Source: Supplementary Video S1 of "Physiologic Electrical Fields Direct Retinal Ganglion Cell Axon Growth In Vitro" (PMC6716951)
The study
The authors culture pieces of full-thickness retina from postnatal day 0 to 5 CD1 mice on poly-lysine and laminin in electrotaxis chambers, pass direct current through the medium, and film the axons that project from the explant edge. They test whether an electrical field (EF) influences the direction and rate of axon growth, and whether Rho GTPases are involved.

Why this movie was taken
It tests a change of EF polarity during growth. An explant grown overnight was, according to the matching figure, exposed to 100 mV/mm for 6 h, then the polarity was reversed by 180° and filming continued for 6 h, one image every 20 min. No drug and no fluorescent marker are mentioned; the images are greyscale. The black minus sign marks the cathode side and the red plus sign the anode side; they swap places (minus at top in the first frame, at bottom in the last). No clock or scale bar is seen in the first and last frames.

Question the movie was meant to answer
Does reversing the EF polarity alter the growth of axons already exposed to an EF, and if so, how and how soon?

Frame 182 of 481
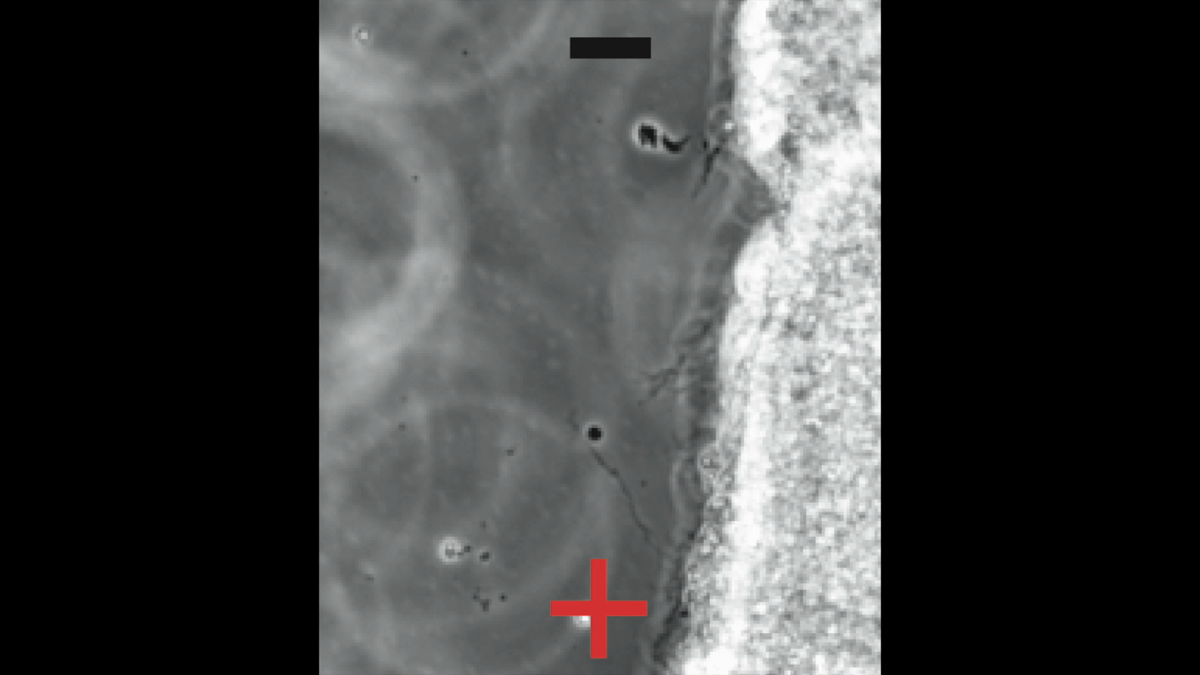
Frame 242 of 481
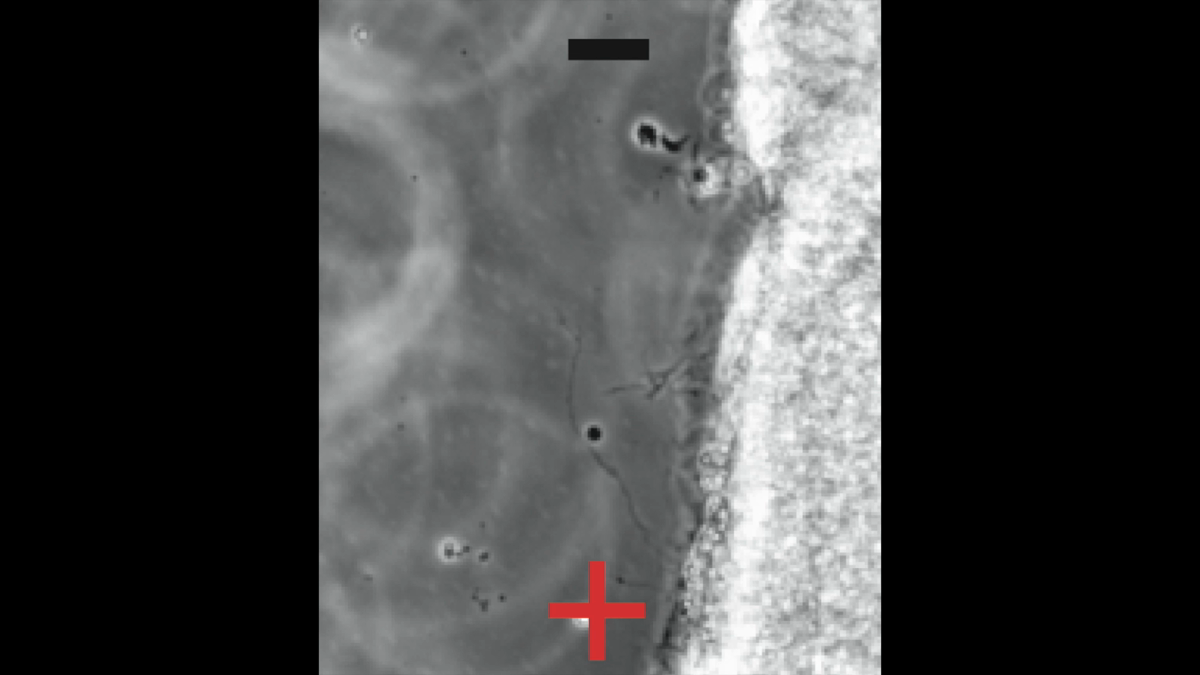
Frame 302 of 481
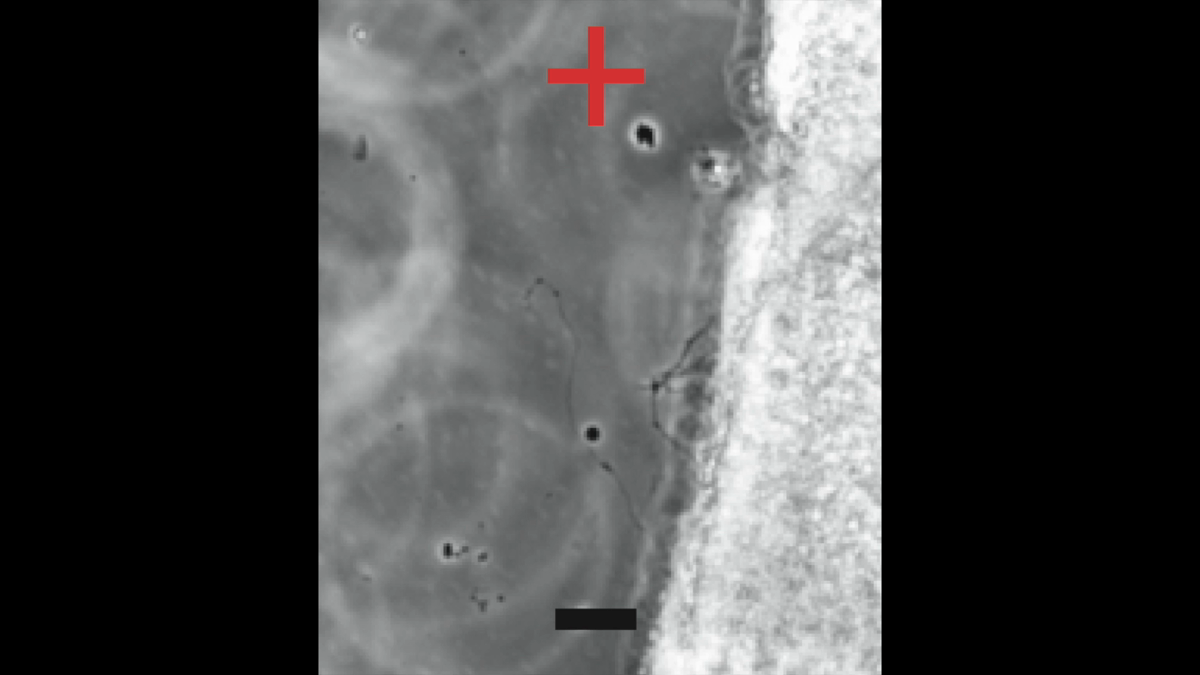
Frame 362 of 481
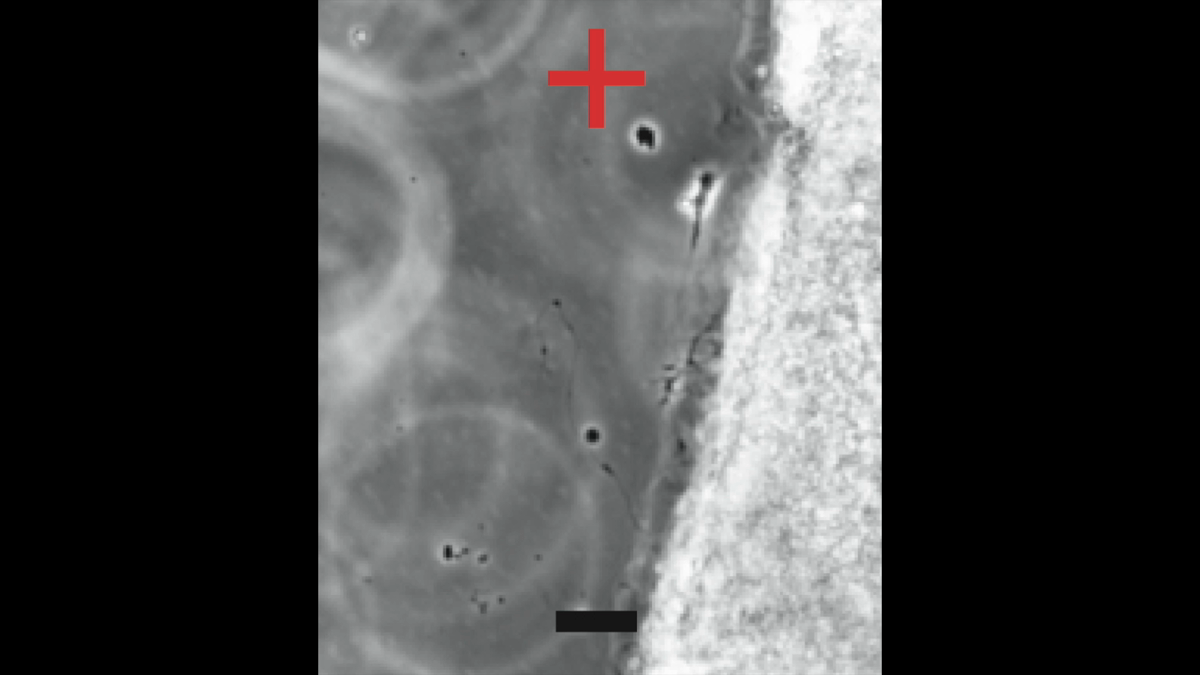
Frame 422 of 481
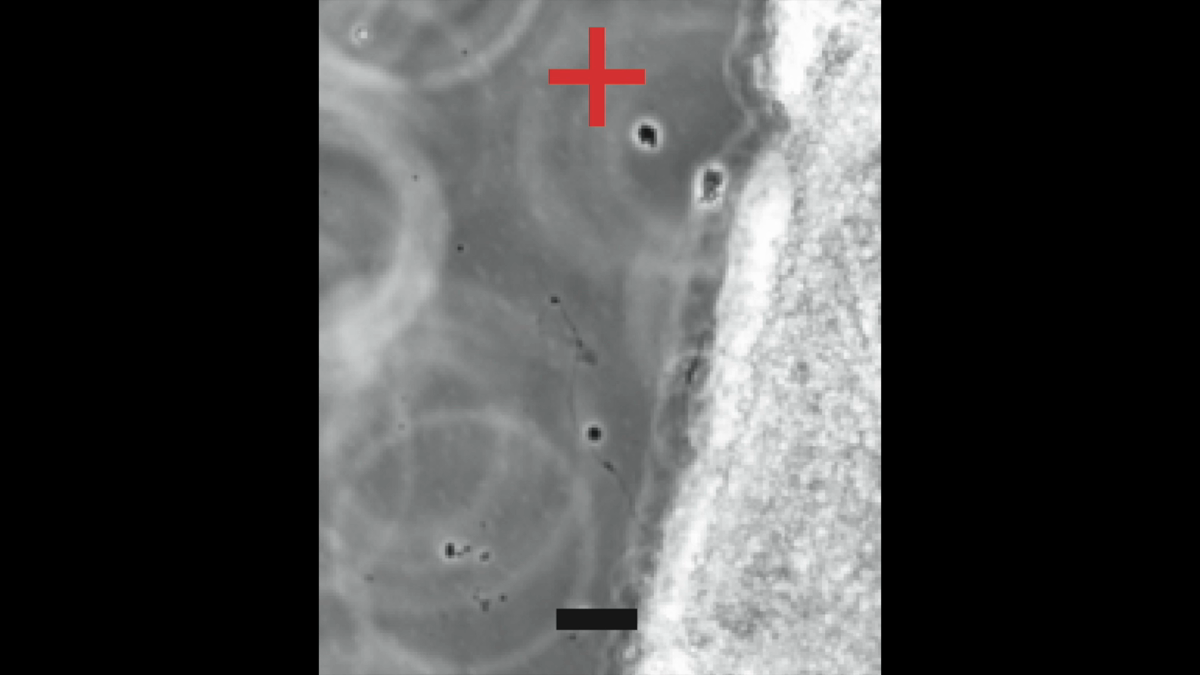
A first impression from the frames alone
The axon reverses by forming a hairpin at its far end while the older shaft stays put. In frame 275, the first reversed image on these sheets, the axon is still extended toward the old cathode. By frame 302 its end is a hairpin, and by frames 343-362 a returning arm lies almost parallel to the shaft, pointing toward the new cathode. The apex ends short of the furthest point reached in frame 275, so distal withdrawal or slippage came with the turn. Growth cones elsewhere are known to steer to fields. Notable here is the local 180° U-turn, where collapse and regrowth from the shaft, or a wide arc, could have occurred instead. Inference: microtubule-stabilised shaft is insensitive while the terminal stretch is re-steered. Only one clear axon shows it.

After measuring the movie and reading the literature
Axon tip U-turns after field reversal, then shortens
When the electric field was flipped, the end of one retinal nerve fibre turned back toward the new negative side while the rest stayed in place, as the paper's own figure shows, and the returned piece seems to have shortened afterwards.

What was not tested comes first. There is no sham switch, no unreversed control movie, no cytoskeletal label and no image spacing short enough to see the turn itself. The cause of this particular turn and its mechanism are therefore inference, and everything below concerns one axon.

A growing axon usually leaves its shaft where it was laid down and explores with its tip. The first reader saw this in a retinal axon whose field was reversed: the end made a hairpin and the shaft stayed. That observation holds. The file contains about 17 distinct images. After alignment on the round particle the axon is still extended toward the old cathode in the first image with swapped signs (187 px beyond the particle), has a hooked tip in the next (189 px, apex 28 px behind the earlier tip), and then a returning arm with total length 219 px. Re-tracing with jittered waypoints keeps this order (191, 193, 223 px; SD 3-6). The shaft stays within 2 px in 5 of 6 later images; the sixth has debris across it. So the first step is a turn or fold at constant length with slippage, and the second is net lengthening toward the new cathode. A passive sweep could explain the first step but not the second.

The first reader did not follow the sequel. The traced arm falls from 78 to 31 px by the end and the apex becomes a dark bulb. Against this, the arm stands out from placement-matched background traces in only 3 of 6 images (f342, f432, f462) and not in f312, f372 or f402, so shortening is probable, not proven.

A microtubule-stabilised shaft is one guess; adhesion to laminin would serve as well. Nor is a still shaft general. In the only other movie (90-degree shifts, 0 of 1 with a hairpin), one axon hooked at its tip and its shaft then swung about 27 px at y=448.

The finding is already in the source paper: Fig. 4A shows this axon with its hairpin and the caption reports the reversal. Group data support field dependence in general (78% of 162 axons against 36% of 271 controls), though retraction counts as redirection there and the movie's timing cannot be matched to the labels. Chick work gives the nearest mechanism, microtubule asymmetry at cathodal turns.

I commit to local re-steering with a stationary shaft at about 0.7. What remains unreported is the two-step course and the probable later loss of the arm, in one axon.

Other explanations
1. Passive folding or sweep of a detached terminal (flow, electro-osmosis, tension). For: no length change between f282 and f312, and apex retreat of about 28 then 20 px. Against: net lengthening of about 30 px by f342, several times the tracing SD. A fold first, growth second course fits equally. Needs 1-2 min imaging, not available. About 0.15 as main cause.
2. Random turn. For: 75% of control axons turned one way or the other. Against: timing and direction; but one axon cannot exclude it. About 0.10.
3. Retraction plus a new branch near y=300. For: the final apex (555,302) lies on the old path and becomes a bulb. Against: f312 looks like a continuous curved tip with apex at y=281, though that arm fails its own null test (p 0.11). About 0.04.
4. Drift, focus, overlay or debris artefact. Against: aligned images, arm absent before the turn, same hairpin in Fig. 4A. About 0.01.

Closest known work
Nearest: PMC6716951 (opened; the source), the same axon and hairpin in Fig. 4A. Left as new: only the measured two-step course and probable later shortening, in 1 axon.
PMC10313674 (opened, keyword passages; chick RGC axons): axons turning in a reversed-direction field, with more microtubules on the inner, cathodal side of the turn (index 2.02, n=6). Same cell type and cathodal turning; no polarity-switch movie in the passages read.
PMC10425404 (opened, keyword passages; same group): cites the redirection; no hairpin description.
PMC3166127 (opened, keyword passages): neural precursor cells reverse within 15 min of field reversal (80%, 45 cells); cells, not axons.
PMC3705140 (opened, keyword passages): growth-cone collapse with retraction bulb, or fold collapse without shaft retraction; no field.
1980s Xenopus reversal work is a memory lead only; searches did not return it.

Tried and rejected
Loading all frames at once failed. Patch correlation misaligned f402-f462 by about 15 px; replaced by particle centroid. A wide-window shaft search picked up background, and a 7 px window could not have shown larger moves; replaced by a free trace. The first version of the checks returned nothing and the second stopped part-way with an index error; the missing parts were rerun. A dark swelling near (606,467) condenses at f312 (19 to 46) but the shaft there is already dark from f102, so it is not claimed. Short processes at the explant edge are swallowed by the spreading edge and were not scored.

